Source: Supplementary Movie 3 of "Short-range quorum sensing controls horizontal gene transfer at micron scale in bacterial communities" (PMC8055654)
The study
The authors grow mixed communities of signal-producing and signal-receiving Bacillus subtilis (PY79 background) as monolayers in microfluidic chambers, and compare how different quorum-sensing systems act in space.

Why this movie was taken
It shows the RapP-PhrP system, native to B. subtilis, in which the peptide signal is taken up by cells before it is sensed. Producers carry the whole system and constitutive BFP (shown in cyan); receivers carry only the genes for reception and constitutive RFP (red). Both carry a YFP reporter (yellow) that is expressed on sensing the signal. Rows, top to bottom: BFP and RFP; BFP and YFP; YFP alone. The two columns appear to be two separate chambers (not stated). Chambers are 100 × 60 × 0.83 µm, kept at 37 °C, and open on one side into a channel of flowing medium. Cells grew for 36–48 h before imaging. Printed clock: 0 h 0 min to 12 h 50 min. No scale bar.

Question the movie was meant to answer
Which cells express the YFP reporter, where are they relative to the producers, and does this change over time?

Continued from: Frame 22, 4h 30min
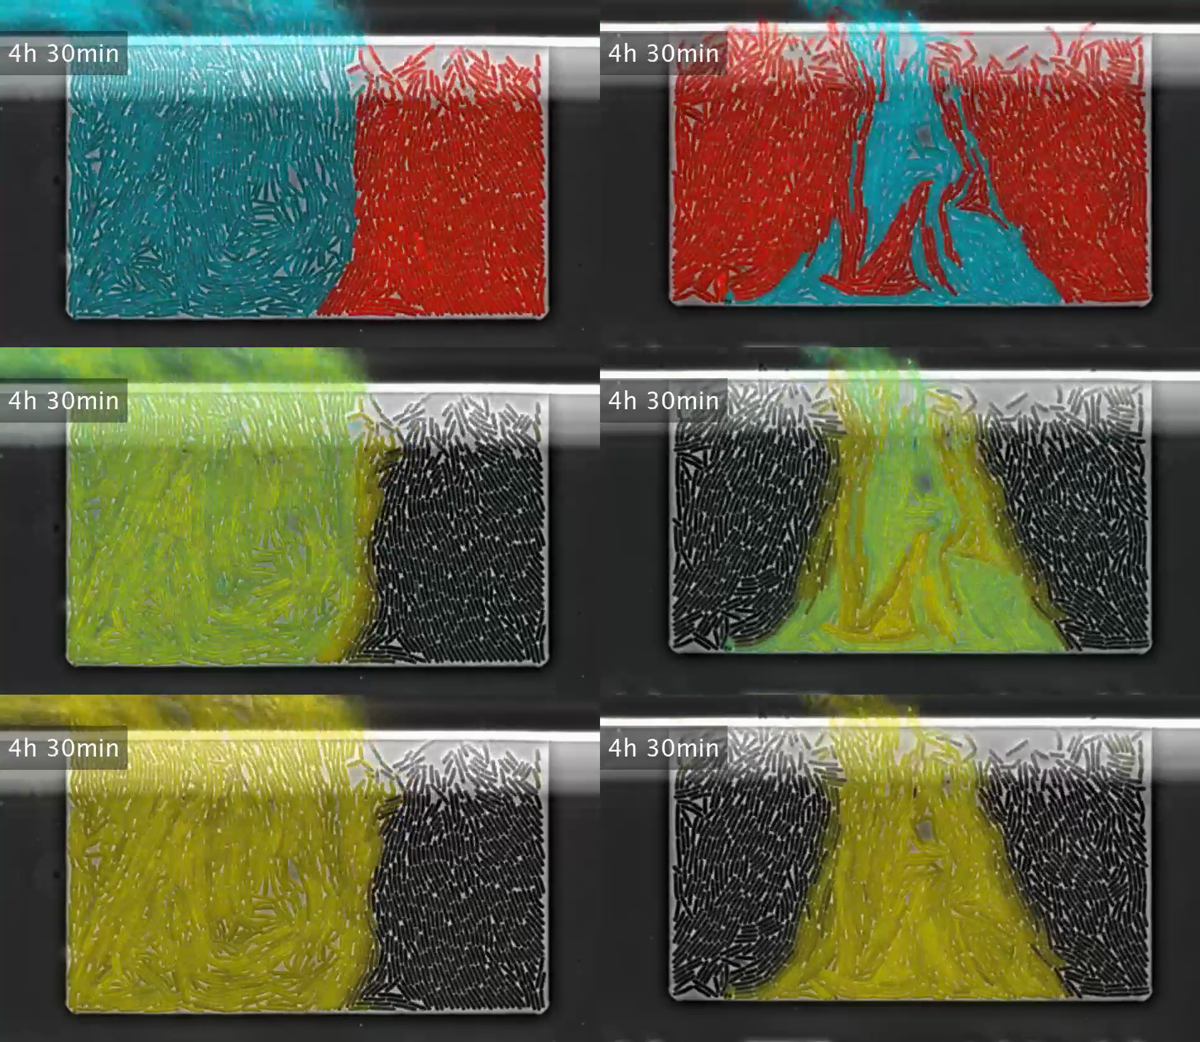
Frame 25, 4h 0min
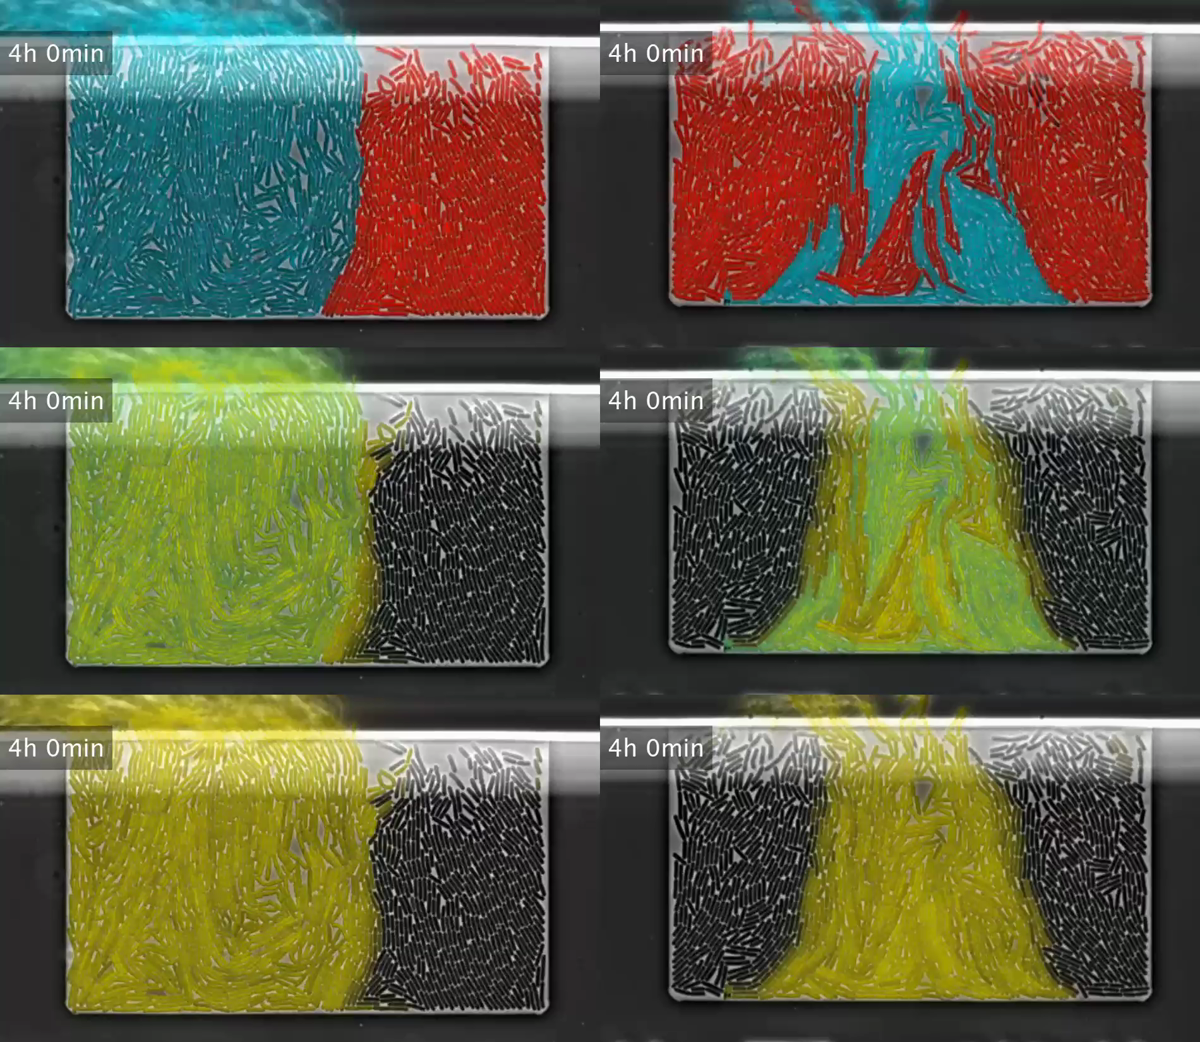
At the main interface, the widened response proves transient. YFP-bearing receivers leave through the mouth and the band behind them shrinks from about 6 µm to 2–3 µm, although the producers stay and even advance by about 1 µm. At 10 minutes a flared group of bright receivers still fills the exit; by 20 minutes the band has thinned, and by 30 only a small clump and scattered bright cells remain there, with dark receivers close to producers just behind them. This fits the earlier idea that growth carries in cells holding previously made YFP, rather than PhrP reaching farther. Deeper in, the band persists at several micrometres, where slower displacement may give cells longer to respond.

In the mixed chamber, the central producers, the patch lacking BFP and YFP, and the receiver island move about 6–8 µm mouthward, faster than over the previous interval. The outer YFP border bows outward by about 2 µm at most near the mouth, where YFP-positive receivers leave with the stream. Local sensing plus transport explains this without wider spread.

Allowing for clock rounding, this interval is 30 minutes.

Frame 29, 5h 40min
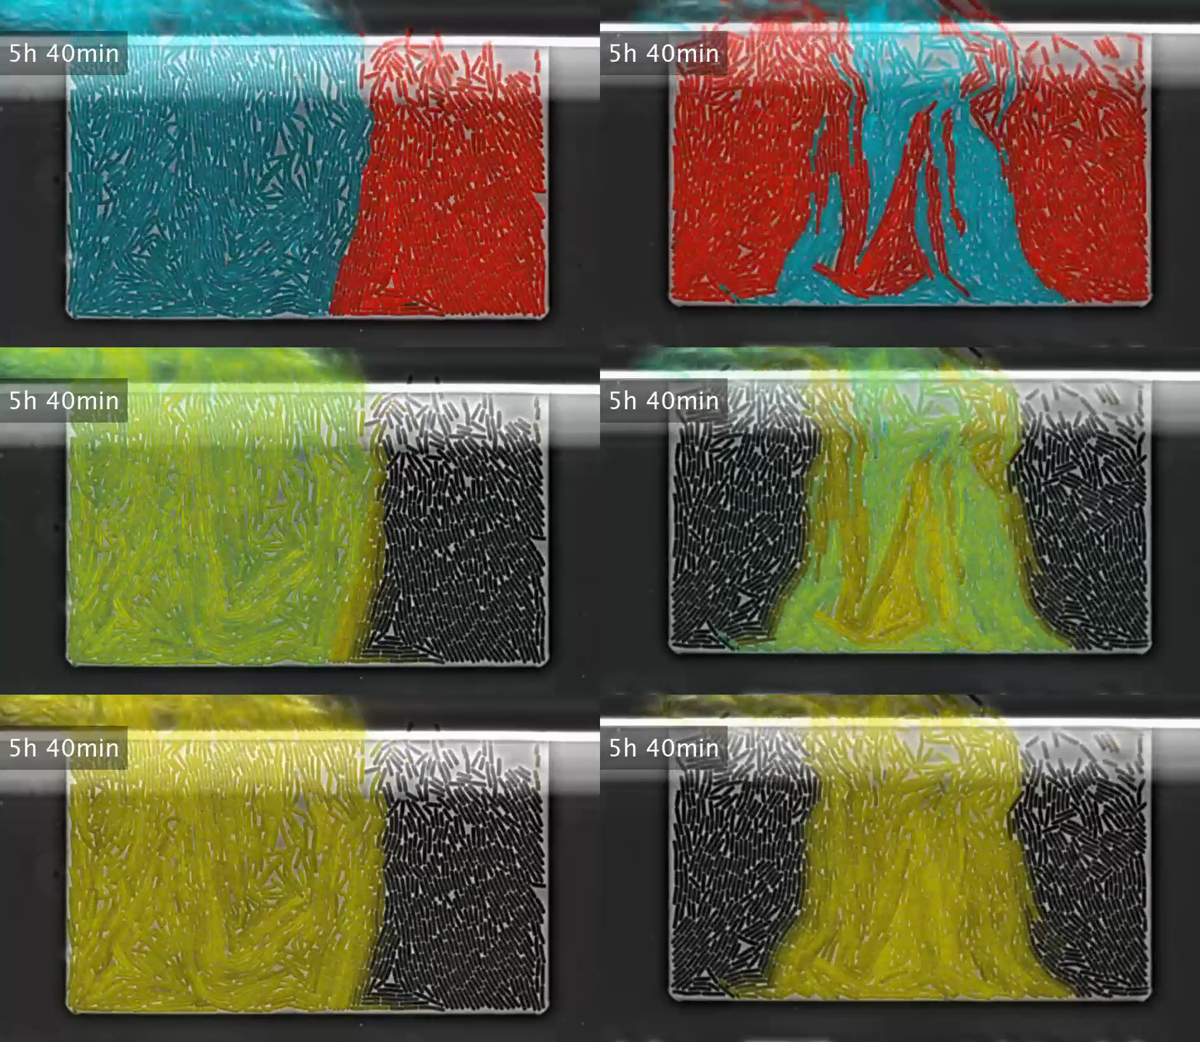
The signal's short reach holds while growth reshapes the mixed chamber. YFP-positive receivers, carried with a thin producer lane, fan sideways by about 10 µm at one side of the mouth, mostly between 10 and 30 minutes, where dark receivers thin out. Just deeper in, the YFP border moves slightly inward. An outward bulge confined to the exit, with an abrupt bright–dark edge, fits transport of responding cells and their nearby producers better than wider PhrP spread, though local sensing may help keep them on. The central receiver island moves about 9 µm mouthward.

At the main interface, producers advance by 2–3 µm nearer the mouth and the responding edge shifts by a similar amount, keeping a narrow band; at mid-depth the band refills to about 5 µm. Along the back wall a single file of dimmer YFP-positive receivers begins to extend away from the interface, probably pushed along the wall by growth. The leftover bright receivers at the mouth are mostly gone by 30 minutes; receivers there are now dark almost beside producers, so brief residence or loss of peptide to flow probably limits response.

The patch lacking BFP and YFP opens into a clear space near the exit, so it was most likely a gap, not dead cells. Allowing for clock rounding, this interval is 40 minutes.

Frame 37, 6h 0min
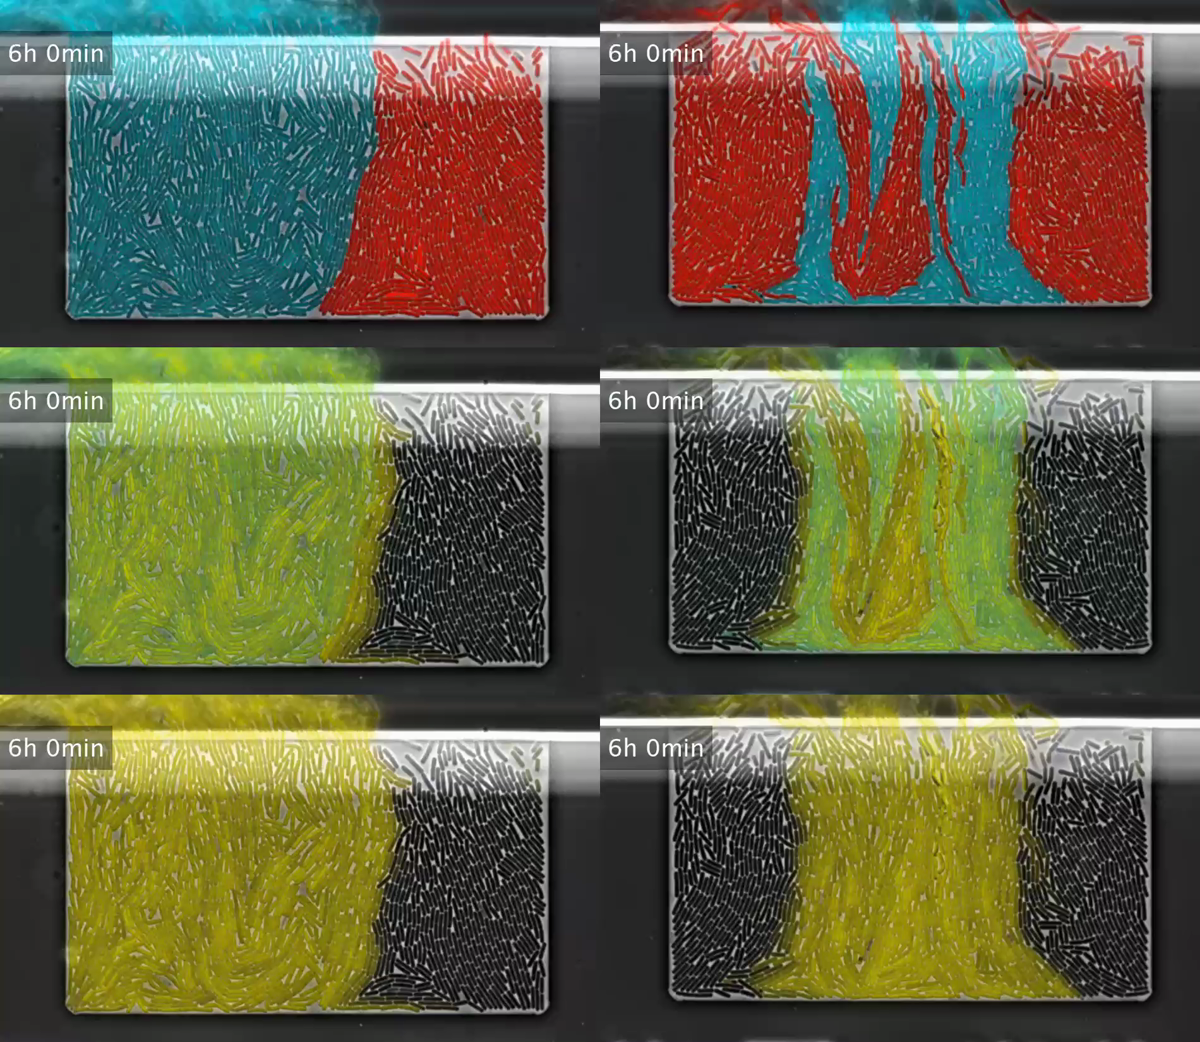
The mixed chamber shows both sides of short-range signalling: receivers enclosed by producers stay on, while outside them the response returns to a thin rim. The flared group of responding receivers is swept out within about 30 minutes, leaving dark receivers close to the producers. This supports the reading that growth carried the YFP bulge there and PhrP did not reach farther.

The central receiver island stretches into a long lane, reaching the mouth after about 40 minutes, and remains YFP-positive with producers on both sides. A back-wall producer lineage also grows to the exit, replacing the broken outer lanes; receivers beside it respond over only about 2–4 µm. That border shifts outward with the producers, whereas the opposite one moves inward by 1–3 µm deeper in as dark receivers advance.

At the main interface, producers advance up to 4 µm at the mouth while receivers advance slightly at the back, and the responding band again reaches the exit at about 4–7 µm. Along the back wall the single file of YFP-positive receivers lengthens by about 6 µm, to nearly 20 µm from the producers, with dark receivers just mouthward of it. Growth along the wall probably drives these cells outward; a wider reach of PhrP should also have lit their dark neighbours.

Allowing for clock rounding, this interval is 80 minutes.

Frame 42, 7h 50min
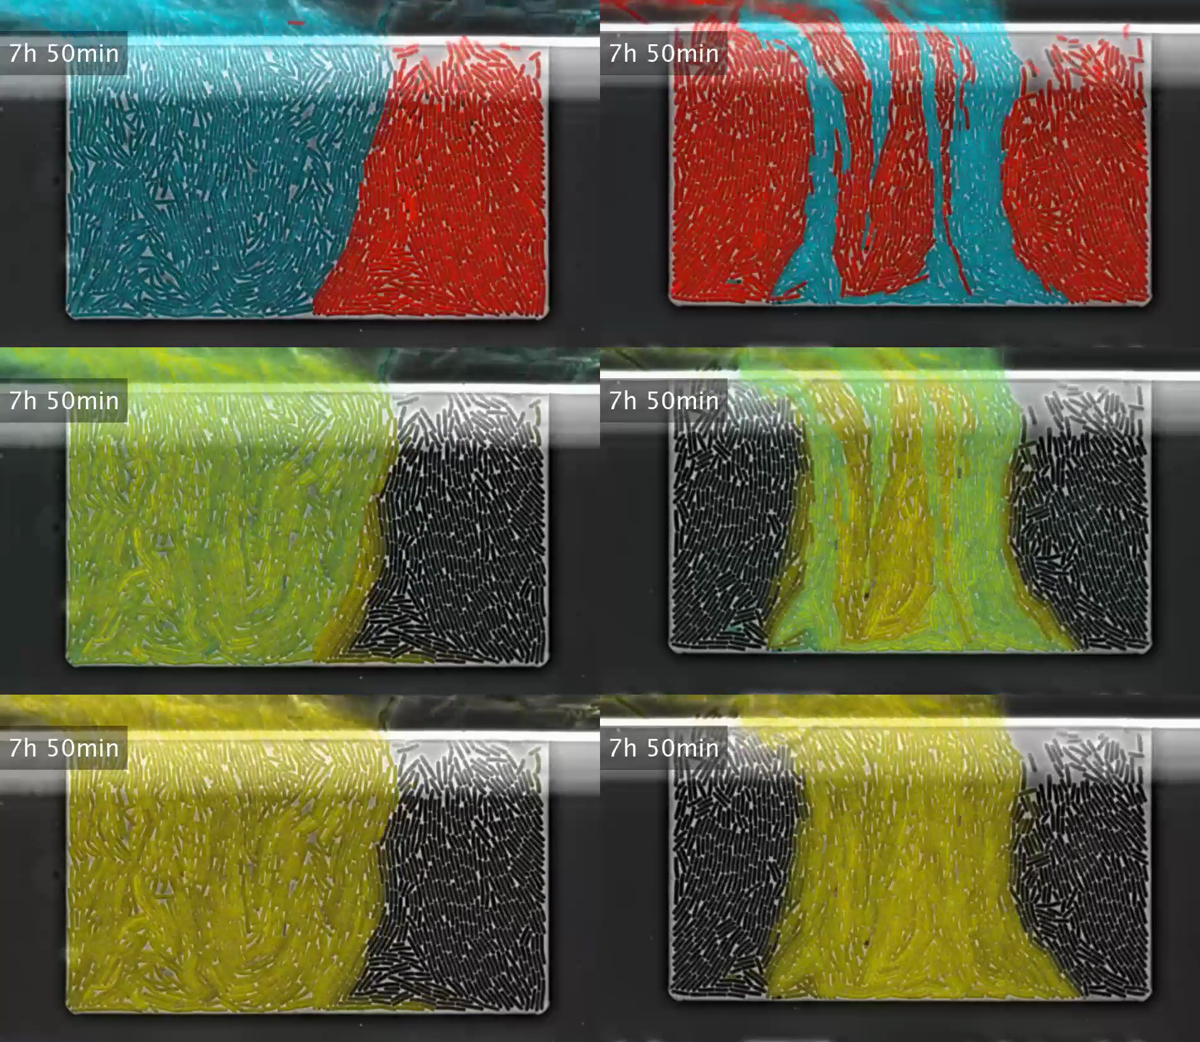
Over this interval receivers enclosed by producers stay on, and outside them the response remains a thin rim that growth reshapes. In the mixed chamber, an outer producer lane bends sideways at the exit over the last 20–30 minutes, carrying the YFP border there about 10 µm outward. The bulge is mostly producers, bringing their own signalling with them, and receivers beside it are dark almost at contact. On the opposite side, receivers press inward by about 1–3 µm at mid-depth and the responding rim moves with them, a few bright cells trailing among dark ones near the mouth. Interior receiver lanes now run broadly out of the exit, all YFP-positive.

At the main interface, producers advance about 3 µm near the mouth, yet the YFP edge there does not follow, so the responding band thins to about 2 µm. It persists deeper in, at about 5–8 µm. Its earlier widening at the exit was therefore probably carried-over YFP. Flow loss of PhrP or brief residence could keep newly arriving receivers dark. The file of YFP-positive receivers along the back wall grows out by another 3 µm, to about 24 µm from the producers, still one or two cells thick beneath dark receivers.

Allowing for clock rounding, this interval is 50 minutes.

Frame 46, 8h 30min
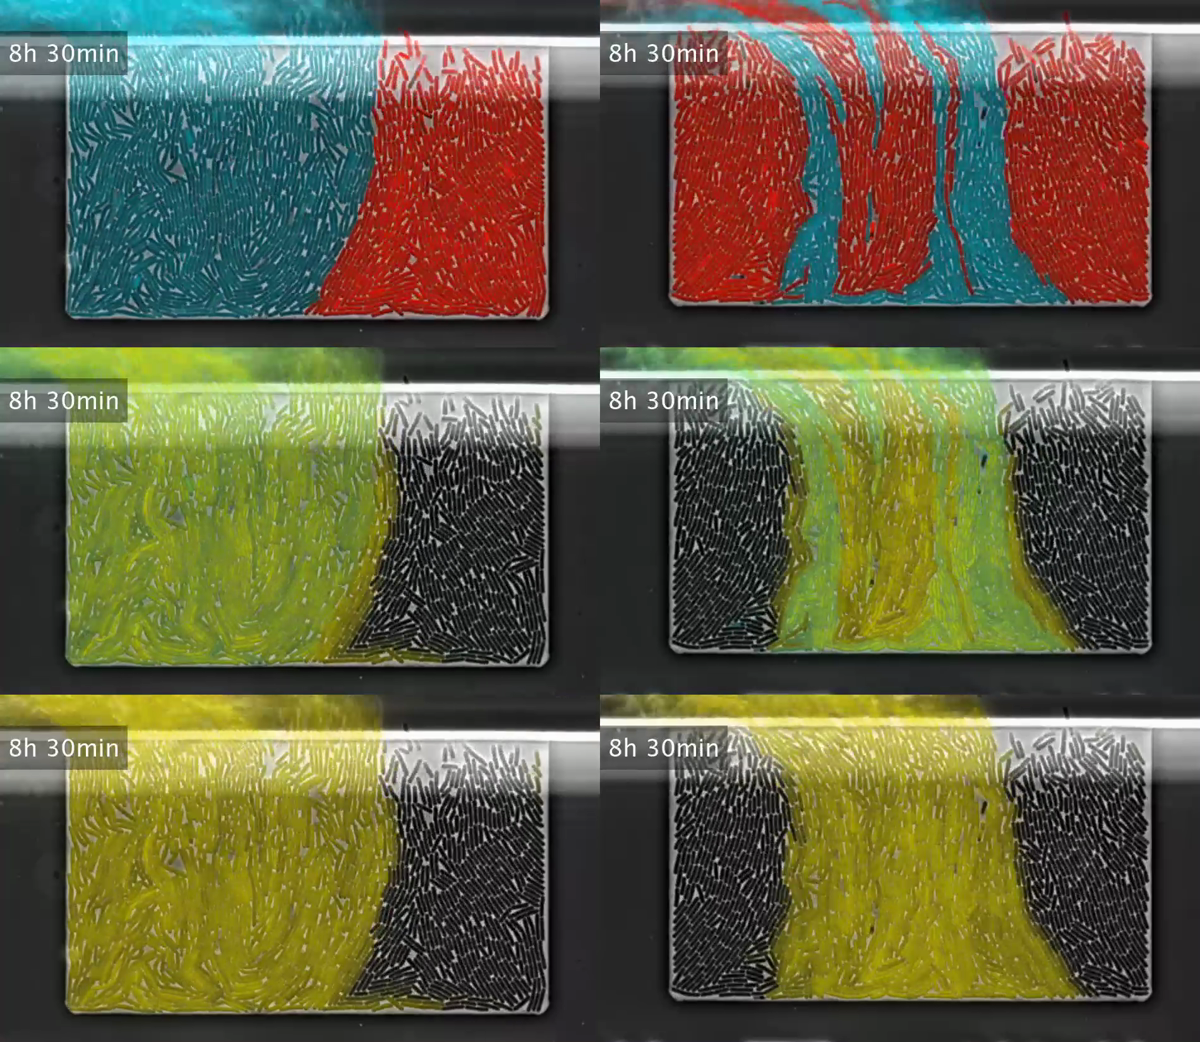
Over about 40 minutes, allowing for clock rounding, enclosed receivers keep responding even as producers between them are carried out. In the mixed chamber the thin producer lane dividing the central receivers retreats mouthward, leaving scattered remnants deeper in. The receivers merge into a block roughly 15–20 µm wide, yet its middle stays as YFP-bright as its edges, farther from intact producer lanes than the outer rim reaches. PhrP arriving from both sides probably helps, but the remnants and undiluted YFP could also sustain it, so this does not show a longer reach.

Outside, the response remains a thin rim. On one flank, responding receivers extend farther toward the mouth beside the producers, with a rim at most about 4 µm wide. On the other, dark receivers advance 3–4 µm at the exit and the bright stragglers there disappear.

At the main interface receivers advance about 3 µm at the mouth, while the responding band, still only a few micrometres wide, extends back toward the exit. Transport from deeper in or fresh sensing could explain this. Along the back wall the YFP-positive file now reaches about 25 µm from the producers and starts to thicken, while the receivers above it, nearer the interface, are dark. Position alone therefore does not decide who is on there.

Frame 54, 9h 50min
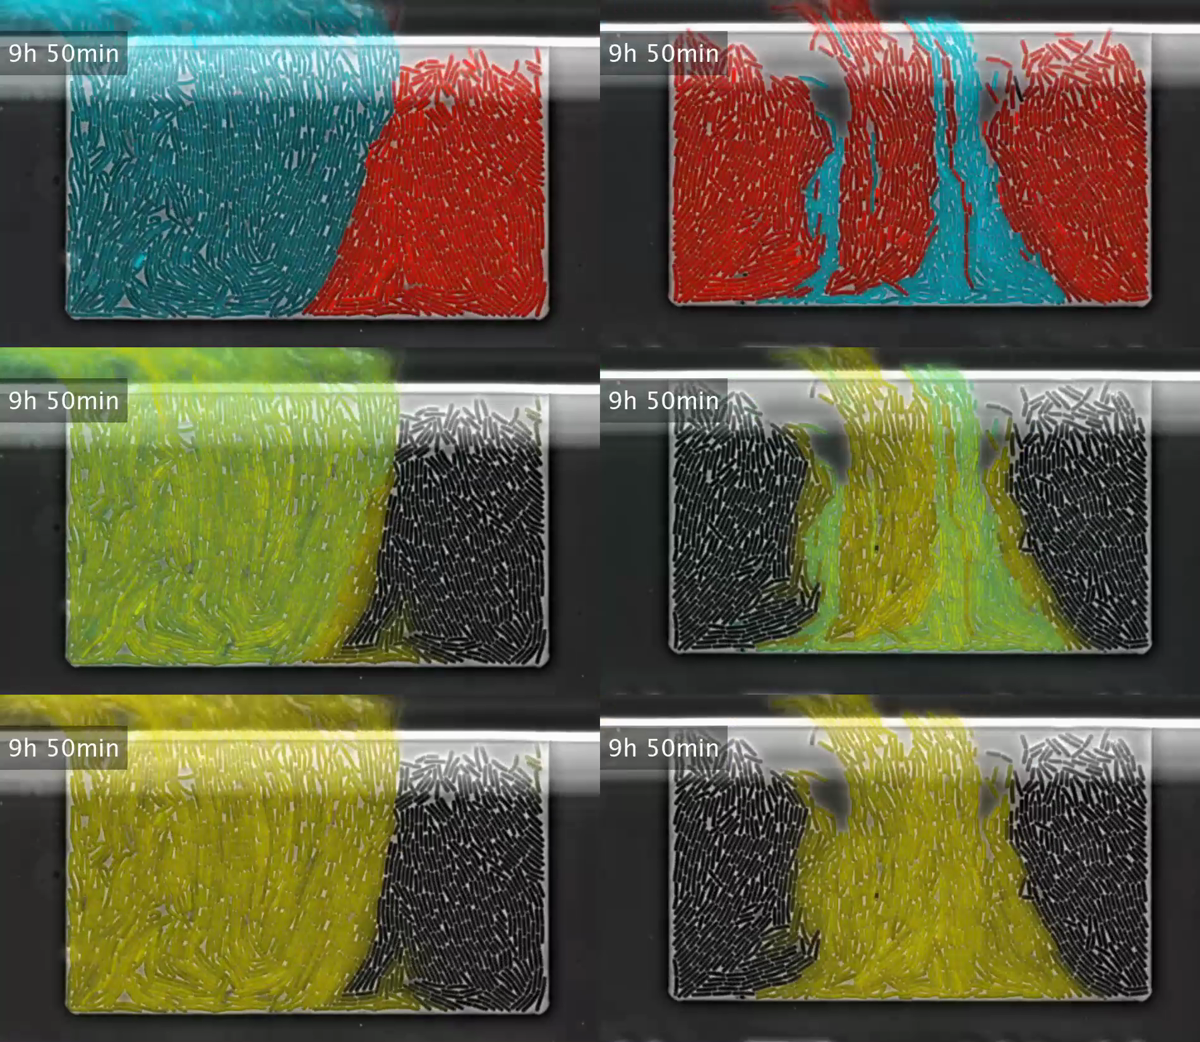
Over 80 minutes, allowing for clock rounding, the mixed chamber abruptly loses producers while receivers outside stay mostly dark. Producer lanes flare sideways at the exit, then in the last 10 minutes detach on both flanks, leaving cell-free gaps. Some receivers lining these gaps are still YFP-positive, as expected if stored YFP outlasts its local PhrP source.

Near the back wall, dark receivers push about 8 µm inward and pinch one producer lane. They are dark almost at contact, suggesting the response lags their arrival. The central receiver block, by contrast, stays as bright as the producers although its dividing lane retreats further. Growth here should halve stored YFP about every 65–85 minutes, so this favours continued sensing of PhrP from both sides, perhaps helped by producer remnants.

At the main interface, producers advance about 3–4 µm at the mouth, beside almost directly adjoining dark receivers; deeper, the band remains about 4–6 µm. The file of YFP-positive receivers along the back wall buckles off the wall and grows into a dim patch reaching about 10 µm mouthward and up to 20 µm from the producers, beyond a wedge of dark cells. The patch grows out of the file, so displacement of a responding lineage explains its place better than a wider PhrP gradient.

